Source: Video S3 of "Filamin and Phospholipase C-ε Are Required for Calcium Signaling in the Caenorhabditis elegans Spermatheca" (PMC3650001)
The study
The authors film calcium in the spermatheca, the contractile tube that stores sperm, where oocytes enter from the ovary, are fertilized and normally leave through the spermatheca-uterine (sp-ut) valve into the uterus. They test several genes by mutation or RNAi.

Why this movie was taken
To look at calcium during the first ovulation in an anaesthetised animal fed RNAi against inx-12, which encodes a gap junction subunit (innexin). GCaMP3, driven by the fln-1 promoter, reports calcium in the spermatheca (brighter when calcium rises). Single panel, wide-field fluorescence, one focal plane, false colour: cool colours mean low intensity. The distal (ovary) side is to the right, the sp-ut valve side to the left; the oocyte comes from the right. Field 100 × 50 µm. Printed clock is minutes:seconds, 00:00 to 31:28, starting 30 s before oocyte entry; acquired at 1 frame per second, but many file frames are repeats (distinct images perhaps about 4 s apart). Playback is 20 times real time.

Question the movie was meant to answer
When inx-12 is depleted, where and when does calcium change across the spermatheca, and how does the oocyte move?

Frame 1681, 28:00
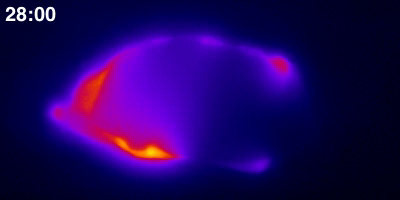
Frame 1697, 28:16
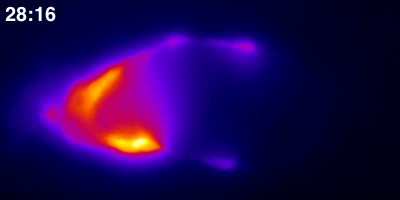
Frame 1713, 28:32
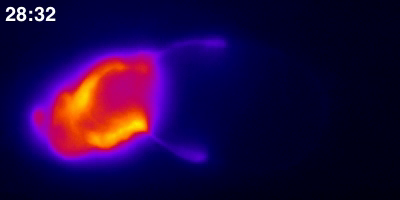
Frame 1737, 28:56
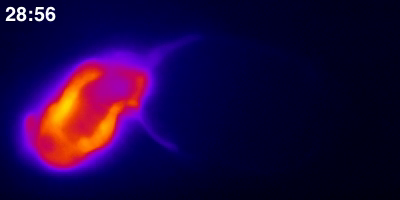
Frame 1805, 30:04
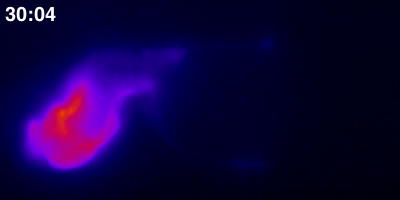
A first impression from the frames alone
After about 27 min of trapping, the proximal cells surge first and the bag then slides backward off the oocyte while the valve stays compact. Seen: the lower flank brightens from 27:20, the distal lips part from about 27:40, the upper flank surges from about 27:50-28:04, and both lips retreat toward the valve along a nearly stationary faint rim. The distal tissue slides off and closes by 31:00. Known: normal exit needs distal contraction timed with valve dilation. Inference: the order of contraction is inverted against a closed valve, so the organ works as a reverse pump and refluxes the oocyte. Depleting a gap junction may therefore change the direction of transport as well as its strength.

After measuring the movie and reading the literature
Egg squeezed back out the way it entered
In one worm, an egg stuck for about 27 minutes in the sperm-storage pouch was released backward toward the ovary while the pouch's exit stayed shut, an event the paper's own movie legend and figure already describe.

The worm's spermatheca normally takes an egg in at its ovary end and pushes it out through a valve into the uterus. In this animal, depleted of the gap junction protein INX-12, the egg is trapped and finally left on the ovary side. The claim that this happens because the proximal cells contract first does not survive measurement in the single event available: the upper distal cell crosses threshold at 1632-1640 s and the lower proximal flank at 1644-1660 s. The tests that could settle cause, an egg label, a manipulation of valve or distal cells, and a second inx-12 movie, cannot be run here.

Much of the sighting stands. The proximal rises are far larger than the distal one, lower flank before upper. The bright lips part from about 9 to 28 um and retreat about 21 um within about a minute. The valve end stays small and shut, though the bag slides about 7 um that way. In the one wild-type movie the opposite is seen at exit: distal cells saturate the display and proximal signal falls.

Several details were off. A gap between the bright lips is already there before the surge, the condition the first reader partly named as refuting. The rim moves outward by about 4 um. Faint beads at its far end slide in until about 31:00 and seem to become the bag's edge, so I infer that dim tissue still sheathed the egg after the bright cells let go.

Nor is this the only surge. At 13:40-20:00 proximal calcium was as high or higher, the egg bulged toward the ovary and was recaptured. One of two surges therefore released the egg. Whether the distal end was tighter the first time cannot be read, because the lower rim was too dark.

The best account is proximal contraction against a closed valve with a distal end that fails to hold. That calcium accompanies the movement is seen; that it pushes, and that INX-12 loss sets its direction, is not tested. The authors saw eggs go either way with non-directional waves in four animals, which argues against a reversed pump as the rule. No full backward release appears in 0 of 5 other movies.

The finding is in the paper: the Video S3 legend says a bright proximal and valve pulse pushes the embryo into the ovary, and Fig. 3 plots it. A later paper pairs proximal calcium with backward motion after kin-1 RNAi. Only timing detail from one animal remains, so I score it low.

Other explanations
1. The distal end opens first and the proximal brightening is partly secondary (shortening and thickening). For: gap measured before the surge; distal cell bright first; Video S2 legend says compact regions look brighter. Against: the lower flank passes half-rise at 1664 s, when the upper lip cell had moved only from x=294 to 290. Probability about 0.3 as main cause; overlaps the favoured account.
2. Random asynchrony, direction varying by animal. For: authors report eggs variably return or proceed, with asynchronous, non-directional waves, n=4; pulse cross-correlation gave no dependable direction in this movie, although in 1320-1500 s it did show distal leading the lower flank by 16 s (r=0.64), which is the normal direction and against inversion. Probability about 0.7 as the general inx-12 rule.
3. Gonad sheath pulling the neck open over the egg. No sheath marker, untested. About 0.15 as main cause.
4. Exit to uterus, rupture, or drift. Against: tissue retreats left, dim outline persists on the right, knob stays small; authors call it return to the ovary. Under 0.05.

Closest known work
Nearest: PMC3650001 itself (source; opened), same event and same mechanism stated for this movie. Left as new: timing detail only.
PMC7444582 (opened): in kin-1(RNAi), raised proximal calcium 'coincided with retrograde motion of the embryo back into the gonad arm'; 50% of 8 returned, sp-ut valve closed, some re-entering. Same: proximal calcium, closed valve, backward exit. Differs: PKA subunit, not a gap junction; otherwise low bag calcium.
PMC7340503 (opened): pezo-1 oocytes that fail to enter slide back into the oviduct; failed entry, attributed to sheath cells.
PMC12645292 (opened): goa-1 failed exits; no reflux in passages searched.
PMC6473838 (opened): review, ROCK/LET-502 controls distal neck closure; no reflux in passages searched.

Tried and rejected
Fixed boxes for valve and flanks: confounded by the bag moving through them; replaced by regional maxima and centroids. Pulse cross-correlation for an inverted order: no dependable direction; the one clearer window favoured distal leading. Automatic lip tracking jumped to the lower flank when the lower lip was dim (25-31 um readings at 1360, 1400, 1460 and 1500-1600 s); not used. Rim-gap comparison between the two surges: not readable before the first. Searches on inx-12, reflux, SPV-1 and gap-junction loss reversing transport found no closer gap-junction case.

